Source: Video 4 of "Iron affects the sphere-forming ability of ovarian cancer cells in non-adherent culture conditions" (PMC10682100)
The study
The authors grow two human ovarian cancer cell lines, HEY and PEO1, attached to plastic (2D) or as floating spheroids (3D), with or without extra iron (100 µM Fe3+, given as ferlixit), and examine iron handling, survival and spheroid behaviour.

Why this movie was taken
It belongs to the spheroid invasion assay. Spheroids were placed in round-bottom ultra-low attachment wells, covered with Matrigel and medium, and imaged on a Leica THUNDER DMi8; the assay was documented at 0, 12, 24, 48 and 72 h. The text assigns Movies 3–4 to PEO1. The file has no descriptive caption; by order this is probably the iron-supplemented PEO1 spheroid, but the treatment is unsure. Single panel, greyscale transmitted light, no fluorescent marker. Scale bar 100 µm. The printed clock runs from 0 to 1.44 s over 145 frames, which appears to be playback time; the real frame interval is not stated.

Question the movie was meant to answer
How do the spheroid's size, shape and edge behave over time in Matrigel, and do cells move out into the gel?

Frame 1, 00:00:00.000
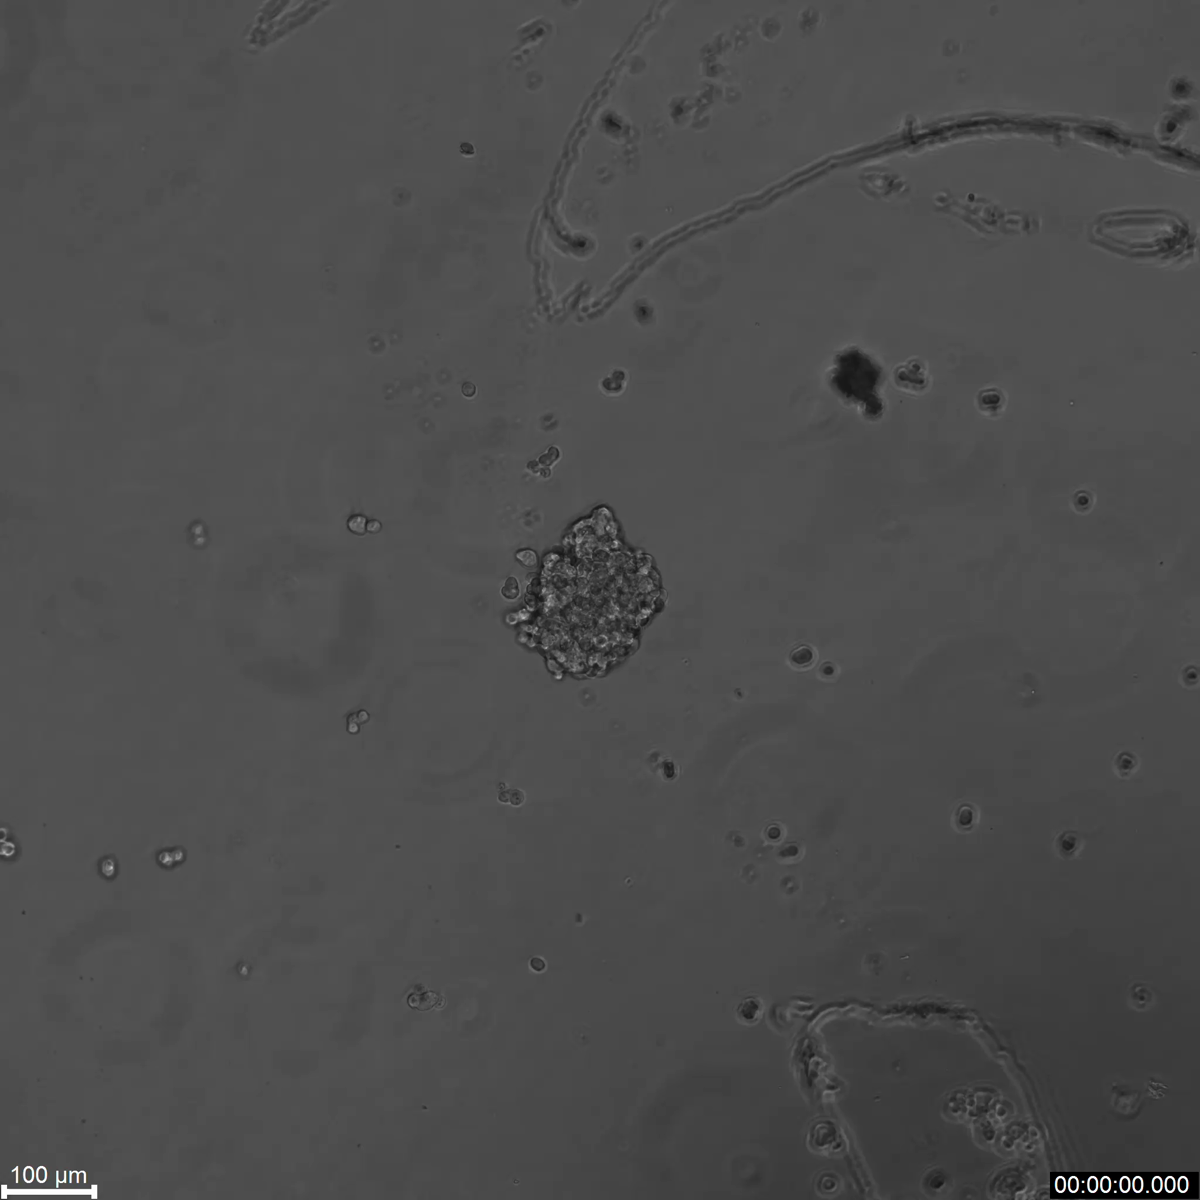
PEO1 cells, from a high-grade serous ovarian cancer, have built a small floating-type spheroid, a model of the clusters that this cancer sheds into peritoneal fluid. Cells denied a surface survive by holding on to one another, probably through E-cadherin here, since PEO1 cultures elsewhere express CDH1 highly and its repressor ZEB1 weakly (PMC7766742). Matrigel now surrounds them with laminin and collagen IV, which integrins can grip, so rim cells face a choice: stay cohesive and divide or compact, or loosen their junctions and push into the gel. Iron could tip this either way, since it feeds DNA synthesis and respiration but also drives lipid peroxidation and ferroptosis; whether this spheroid received it is uncertain.

At the start, the spheroid is roughly 160 µm wide and 185 µm long, probably several hundred cells if it is about as deep as it is wide. Individual rounded cells remain distinguishable throughout, and the margin is knobbly with one blunt protruding lobe, so the aggregate is cohesive but not tightly compacted into a smooth sphere. No strands or elongated cells extend from it. The two cells just beside its edge, and the single cells and small clumps scattered through the gel, were already separate at this point, probably unincorporated or shed during transfer, so they cannot be counted as invasion.

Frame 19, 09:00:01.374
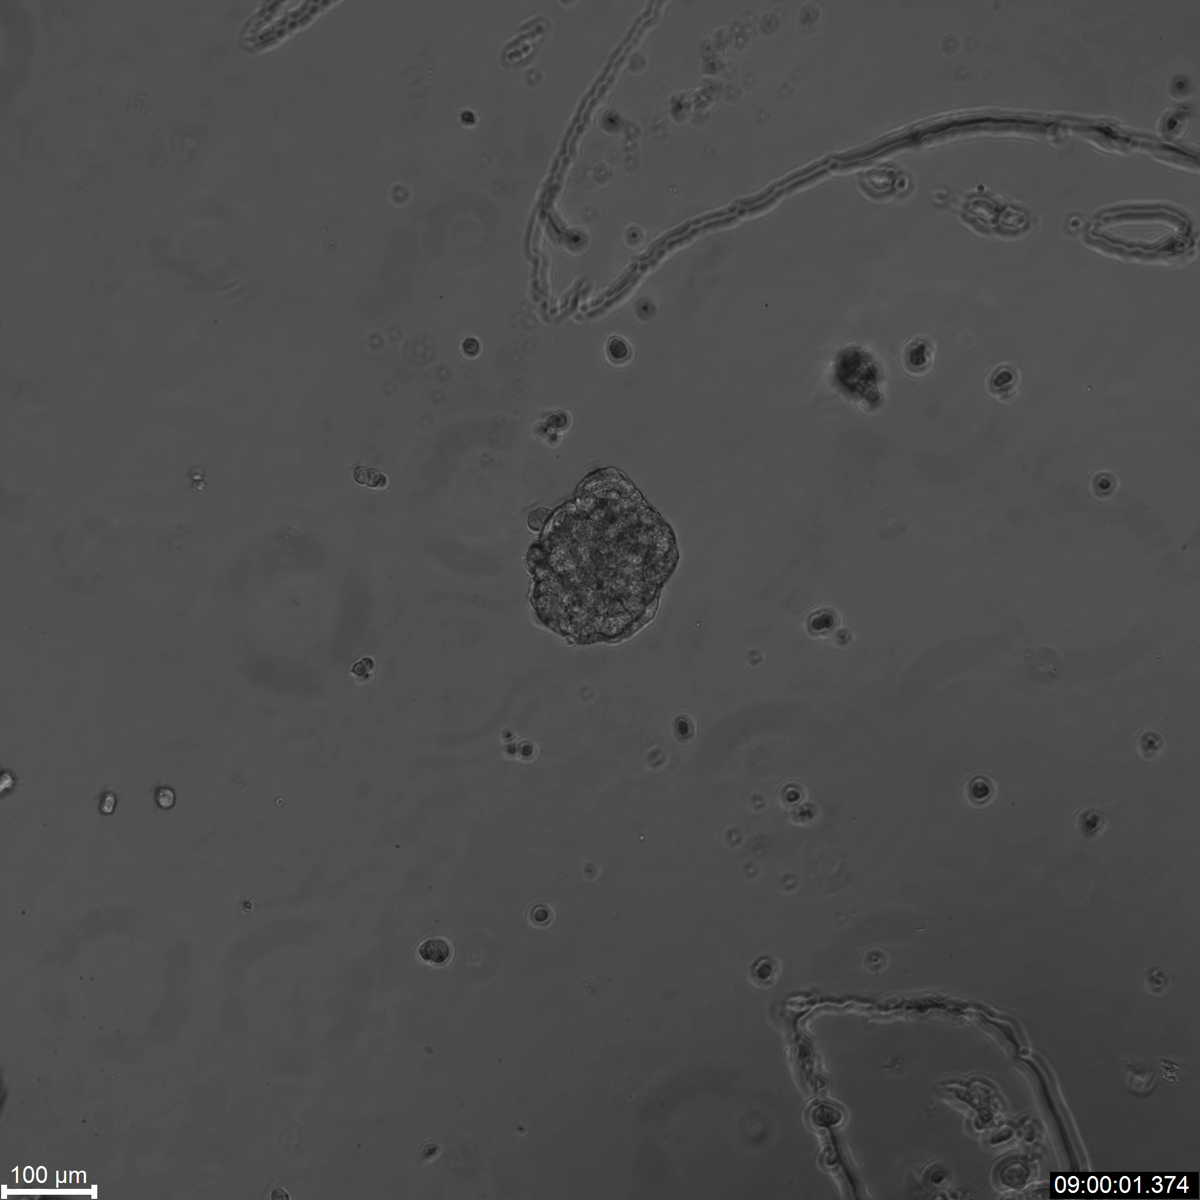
The PEO1 cells are strengthening their mutual contacts and turning a loose cluster into a continuous, epithelial-like mass. Most of the knobbly rim evens out over the first 4.5–6 h; by 9 h individual rounded cells are hard to pick out in the interior and flattened outer cells form a thin border, although the blunt lobe and a few rim cells still stand out. Probably cadherin junctions spread between neighbours while cortical actomyosin tightens the surface, although a focus shift may exaggerate the effect. Projected area rises by only about 10%, part of it from loose cells joining the edge, so the cells have fused their outlines without shrinking and with little growth.

Several small clumps in the gel also round up, which supports a general adhesive response. Of the two loose cells beside the spheroid, one has flattened into its rim and the other rests against it as a rounded cell; no cells or strands leave. Over the first 3 h the spheroid and its neighbours shift together by about 30–35 µm while the thick borders elsewhere in the field hold nearly still, so the gel around them is settling, not the cells migrating. The clock advances about 30 min per frame, so it shows real time, not playback time.

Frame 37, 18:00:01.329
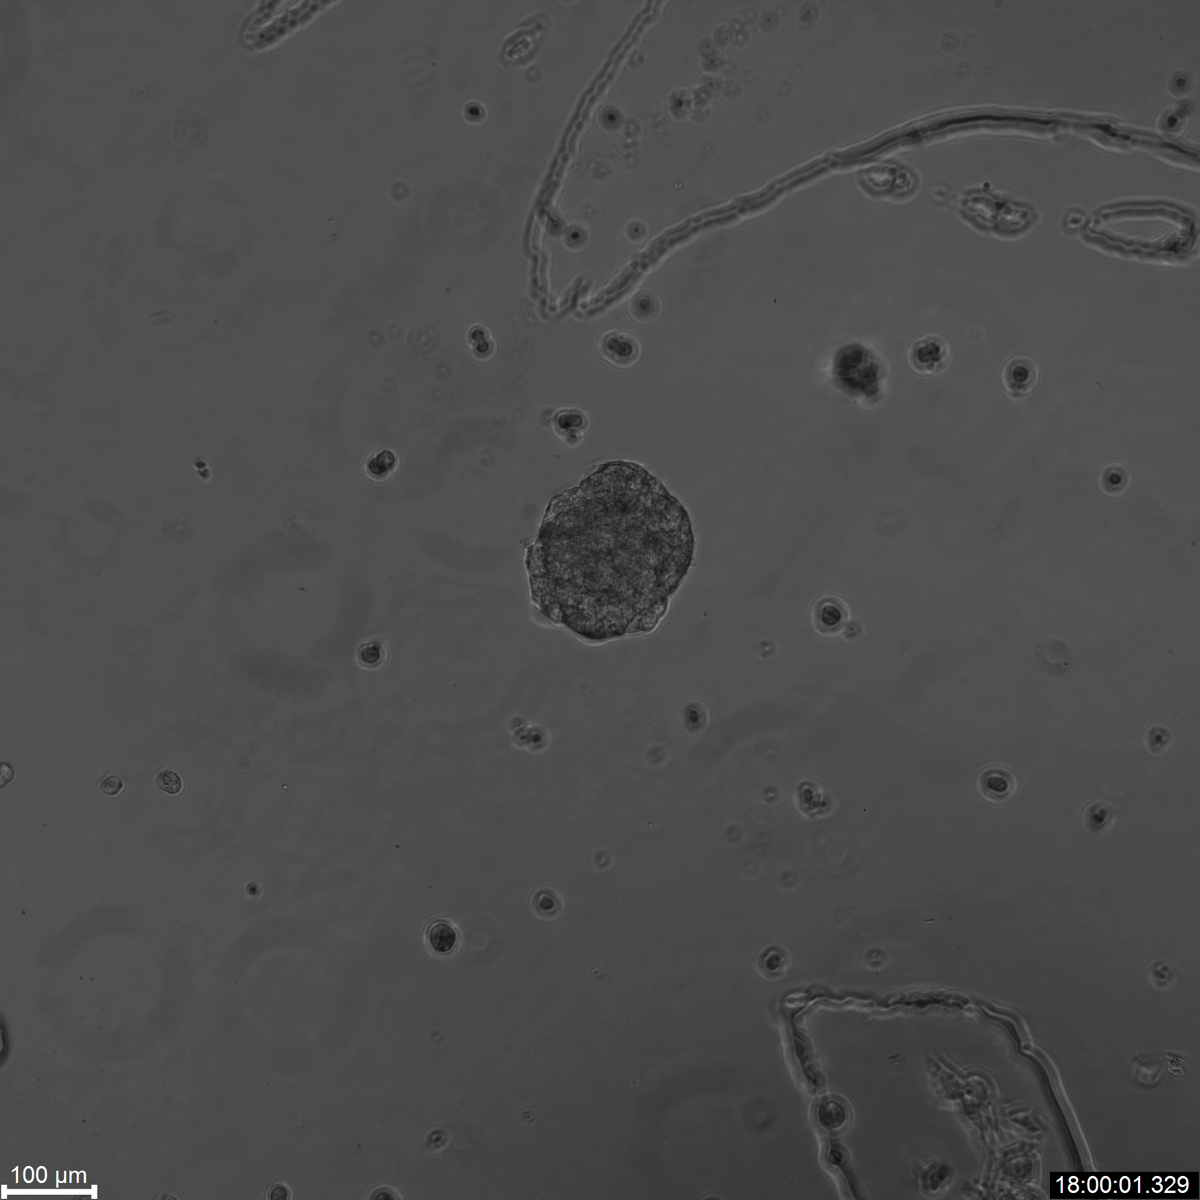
The PEO1 cells are completing their merger into one rounded body and have probably begun to add mass. The blunt lobe is drawn into the main outline, and the loose cell resting against the edge stays distinct until about 15 h, then can no longer be told apart, so it was probably incorporated. The spheroid widens gradually from about 160 to 175–180 µm while its length rises only from about 180 to 190 µm, and its projected area grows by roughly 15%, suggesting that growth and surface tension fill out the shorter axis, though flattening could contribute. Its interior darkens a little further and looks more even, consistent with tighter or thicker packing.

Near the spheroid, one single cell becomes a close pair between 13 and 13.5 h, most likely by division, so at least some PEO1 cells appear able to proliferate here. A second rounded body, which had compacted from a small clump, shows two outlines by about 18 h, which could be either division or older cells coming apart. No strands or departing cells appear, so cohesion still prevails over invasion.

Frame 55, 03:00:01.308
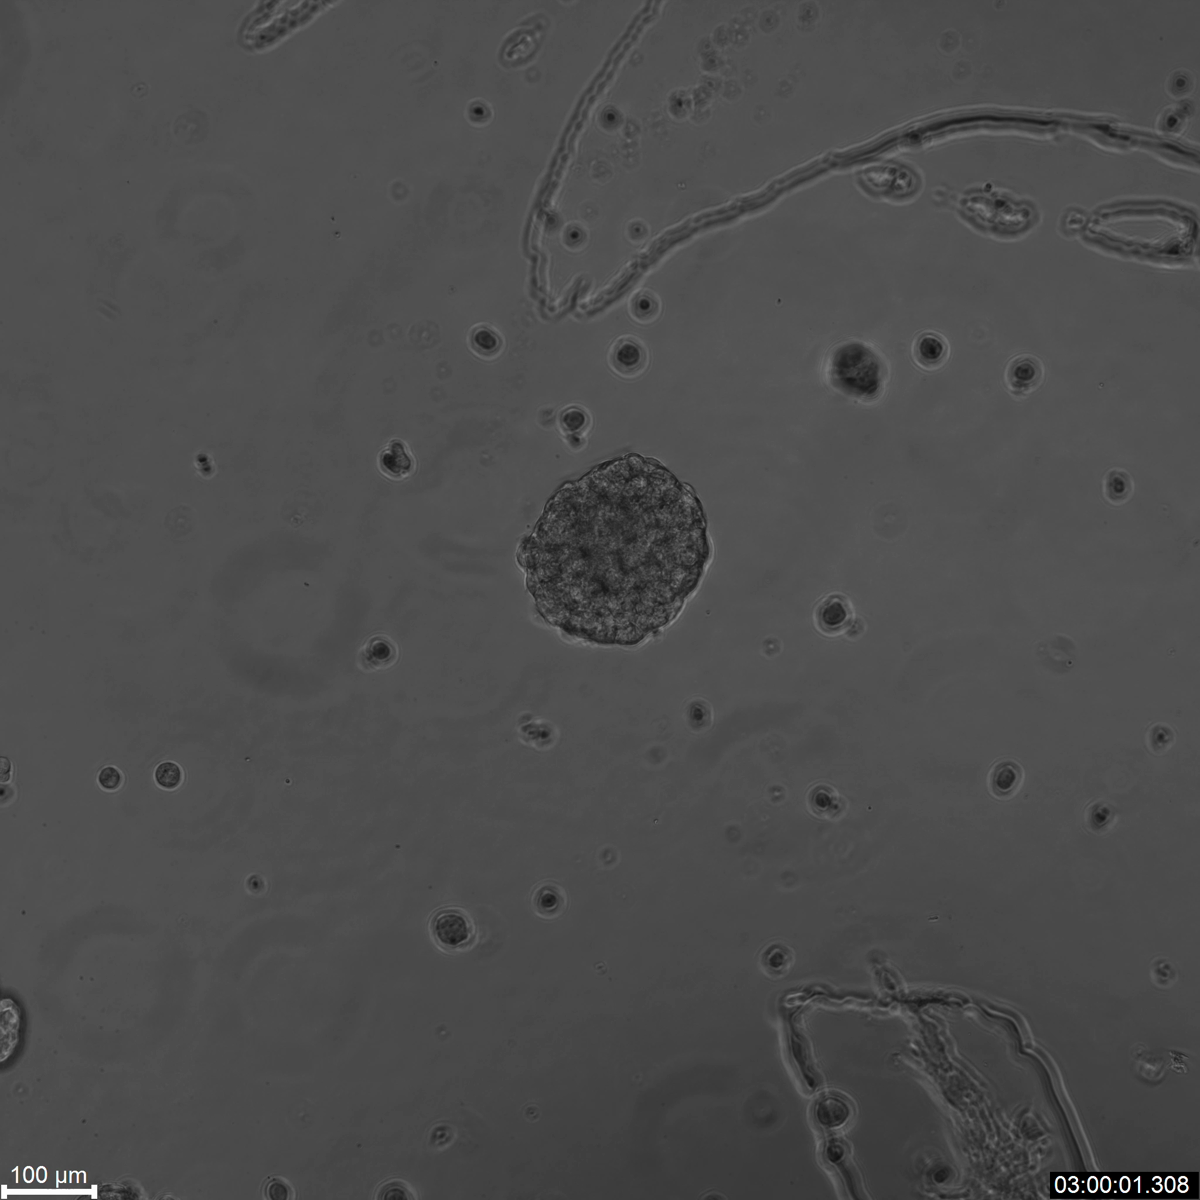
The PEO1 spheroid is growing as one cohesive body, and the growth is now clear in both axes. By 27 h (the clock has passed midnight), it has widened from about 180 to 205 µm and lengthened from about 190 to 200 µm, becoming almost circular. Its projected area rises steadily by roughly a fifth. Probably cells divide and enlarge while junctions and surface tension keep the mass round; because both axes increase, simple reshaping is less likely, although flattening or looser packing could still add area.

Toward the end, the rim becomes finely scalloped and the interior mottled at about cell scale. Outer cells may be rounding or bulging under growth pressure, but a focus shift could also do this. These bumps remain attached, with no strands or departing cells.

The new cell pair nearby alternates between a dumbbell and a single oval outline, which fits two adherent daughters turning and compacting against each other. In an enclosed patch far from the spheroid, cells behave differently: they spread flat and advance as a band by roughly 50 µm, reaching the patch's border by about 27 h. The same line can therefore migrate as a sheet where it finds a surface.

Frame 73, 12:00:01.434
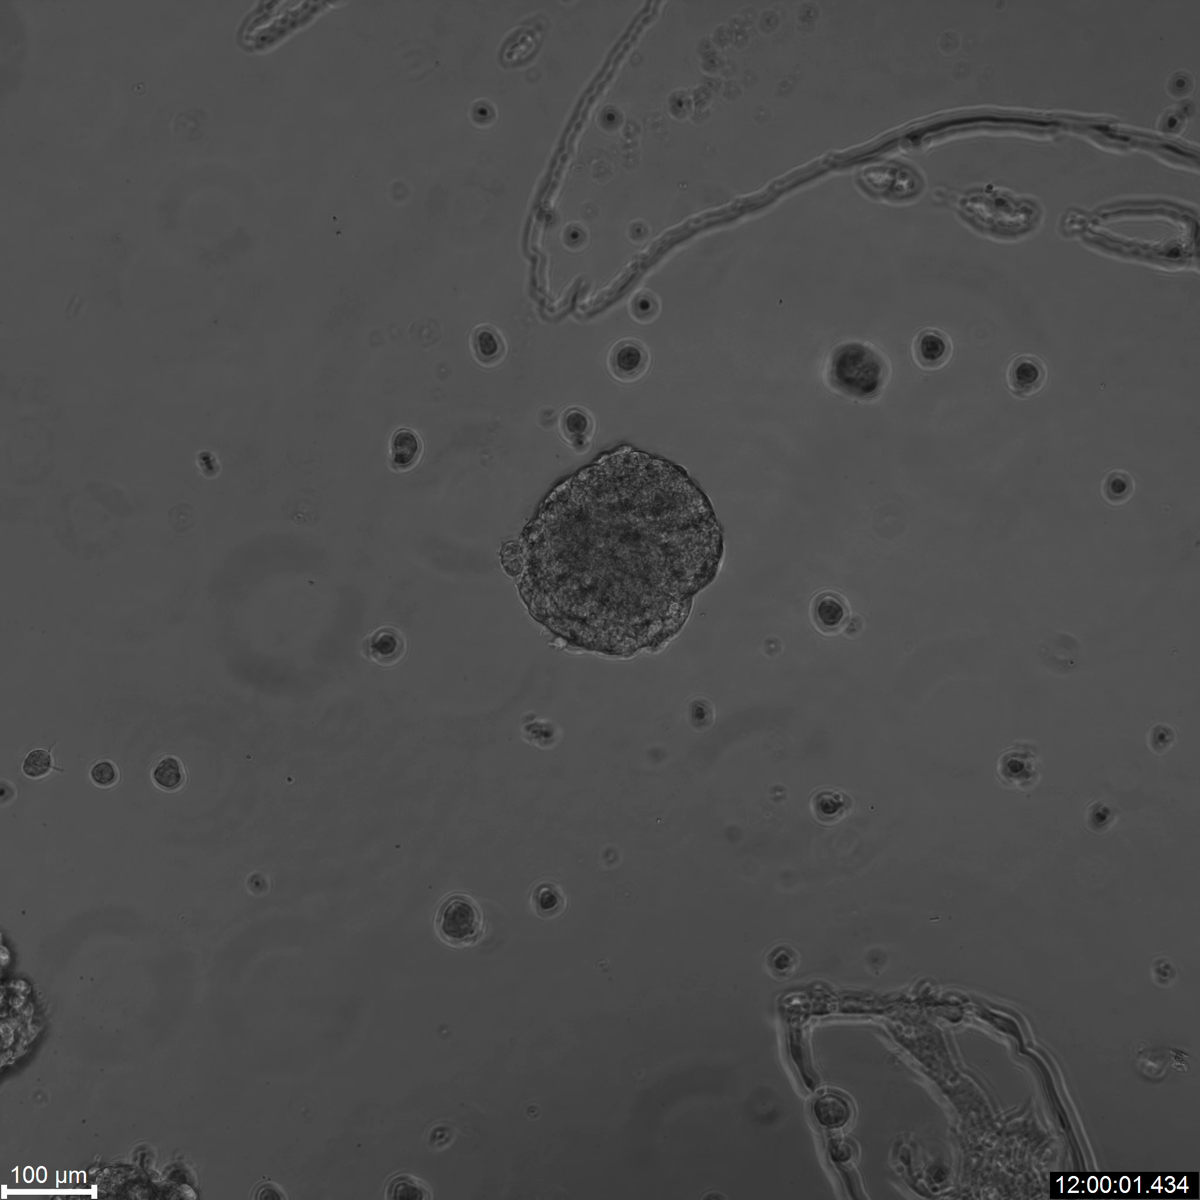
The PEO1 spheroid keeps growing at a similar pace, and its rim is now yielding unevenly. By 36 h the main body has gone from about 205 to 225 µm in both axes, adding about a fifth in projected area, probably through continued division and cell enlargement. From roughly 30–31 h, a small bump on one side swells into a distinct rounded bud, about one to two cells wide and still attached. It could be a dividing or loosely held rim cell, an extruding cell, or local overgrowth; its blunt shape does not suggest an invasive strand. A shallow notch opposite hints at lobes growing at different rates.

The first protrusions into the gel come from elsewhere. In the enclosed patch where PEO1 cells have spread as a sheet, thin finger-like extensions cross the border at about 34.5 h, and a cell body bulges there by 36 h. Far from the spheroid, a small lobed cluster of a few cells also moves about 35 µm relative to its neighbours, mostly between about 31 and 36 h, and compacts with thin, filopodia-like spikes. So protrusive activity is possible in this setting, while cells in the spheroid remain held together. Knobbly aggregates at the field's margins also advance into view, through growth or movement.

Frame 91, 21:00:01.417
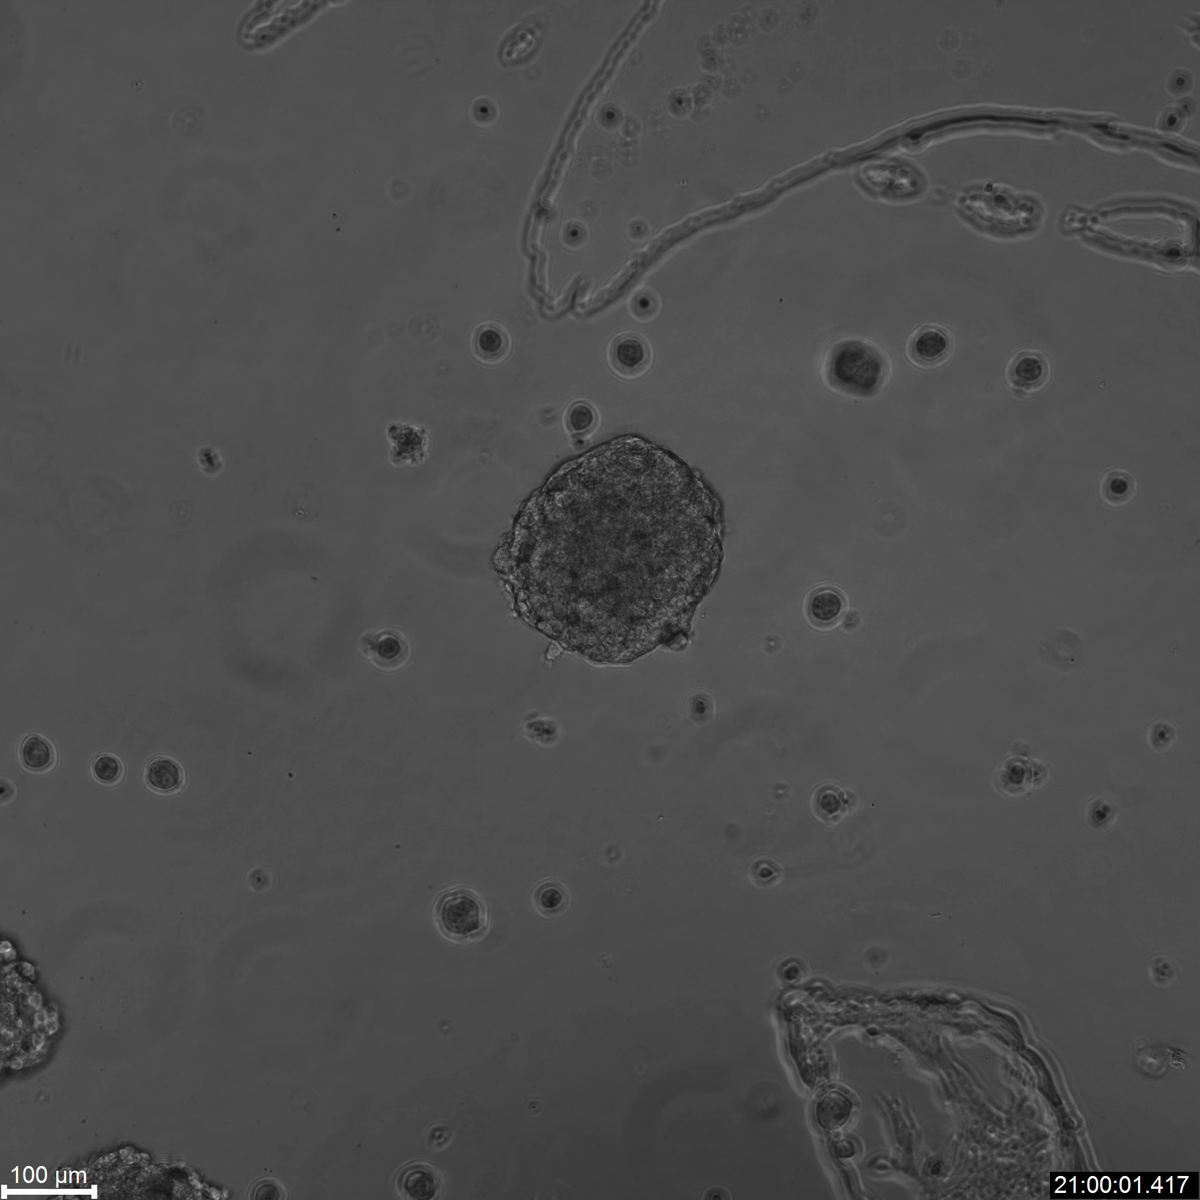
A PEO1 cell invades during this interval, but it leaves the spread sheet in the enclosed patch, not the spheroid. The cell that was pushing across the patch's border comes free at about 37–37.5 h, then travels some 200 µm in 7 h, at around 30 µm/h and largely in a spindle or forked shape, before rounding by about 45 h. It still lies more than 200 µm from the spheroid's edge. Cells spread on a surface may already have the polarity and matrix grip needed to leave, whereas spheroid cells are held by their neighbours; whether it crossed gel or followed an interface cannot be told.

The spheroid keeps growing at an unchanged pace, to about 240 µm across by 45 h, with roughly 17% more area. The side bud has broadened into the rim, favouring local overgrowth over a cell being shed. From about 41 h rim cells near it carry fine, filopodia-like spikes under 10 µm long, so they probe the gel without entering it. The opposite notch now carries a dark, knobbly clump, and another cell-sized bump hangs by a narrow neck; neither leaves.

One separate rounded body near the spheroid becomes blebbed from about 43.5 h, probably dying by apoptosis; iron toxicity cannot be inferred.

